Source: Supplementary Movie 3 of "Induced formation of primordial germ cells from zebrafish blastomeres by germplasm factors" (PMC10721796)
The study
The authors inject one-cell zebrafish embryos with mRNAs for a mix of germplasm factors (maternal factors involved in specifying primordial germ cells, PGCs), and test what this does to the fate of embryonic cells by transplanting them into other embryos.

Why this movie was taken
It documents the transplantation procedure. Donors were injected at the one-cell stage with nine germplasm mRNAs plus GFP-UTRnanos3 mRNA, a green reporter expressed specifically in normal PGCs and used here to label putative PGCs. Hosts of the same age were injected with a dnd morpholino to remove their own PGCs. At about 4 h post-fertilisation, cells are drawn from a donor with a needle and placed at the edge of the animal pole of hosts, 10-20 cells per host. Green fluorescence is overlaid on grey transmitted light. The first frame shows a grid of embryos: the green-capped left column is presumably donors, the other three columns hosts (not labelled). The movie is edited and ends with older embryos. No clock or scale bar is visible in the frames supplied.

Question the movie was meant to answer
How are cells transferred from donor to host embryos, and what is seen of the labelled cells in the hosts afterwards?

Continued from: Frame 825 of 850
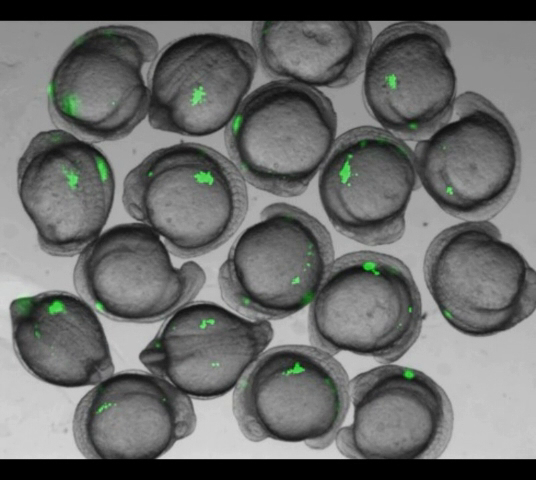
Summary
Zebrafish blastomeres at about 4 h are loosely adherent and largely uncommitted, so they can be moved between embryos. At frame 1, donors express GFP across the blastoderm and hosts show none. Between about frames 101 and 265, a needle strokes through a presumed donor's cap, and granular material streams up the shaft away from the tip (clearest at 171-179 and 205-211). From about frames 275 to 625 it enters five presumed hosts in turn. While the tip holds still in each, often near the cap-yolk border, the granular column slides back toward the tip and then stops. Surface and yolk recoil without visible leakage.

By frames 649-715, localised GFP marks grafts in at least 24 of 28 hosts, about 20 of them obvious; frame 719 resolves one as a bright core with separate cells. The edit then jumps to somite-stage embryos (789-825, roughly 16-18 h by morphology). GFP is evident in about 17 of 18, often clustered where trunk meets yolk. In normal embryos, Cxcl12 guides PGCs to this region, and nanos transcripts are protected in PGCs but repressed by miR-430 in somatic cells [PMC2759513]. The donor cells probably behaved like PGCs, although their migration was not filmed. The grid, close-up and older-embryo views are held pictures, so only the needle scenes show real movement.

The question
The movie answers the first part well. Cells are drawn from a donor in repeated strokes (101-265), and one needle load is shared among at least five hosts (275-625), commonly near the blastoderm margin. The first filling is probably cut out (99-101). Single expelled cells are not resolved, but delivery is supported by reversed flow in the shaft (309-323, 373-397, 461-487, 521-547, 603-615), by a clump left in the first host (347), and by discrete GFP patches in hosts that began GFP-negative (649-719). Afterwards, labelled cells persist in most of the older embryos shown, many beside the trunk (789-825). This supports PGC-like fate without proving it, because GFP protein may linger, individual hosts are not followed, the older embryos may be selected, and there is no control graft without germplasm factors. Host PGC loss and germline function are not shown.

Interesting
1. Donor cells lie on both sides of the midline in at least one host, while others show a cluster on one visible side (789-825). A small graft may split between both future gonads, perhaps depending on where it was placed. Confidence is moderate for the bilateral case and low for one-sidedness, since side views hide clusters. Dorsal imaging after grafting at known positions would test this.

2. Some labelled cells lie outside the main clusters: near a head, in a row along a trunk, or as a diffuse patch. They may be lagging PGCs or somatic cells with leftover GFP. Confidence is high that they exist and low about their identity. Vasa staining plus a ubiquitous lineage tracer would separate these, and would reveal donor cells that lost the reporter.

3. The punctured donor's surface recoils almost at once (about 267). This suggests passive elasticity of the enveloping layer, with moderate confidence. Live actin imaging with and without myosin inhibition could separate recoil from active closure.

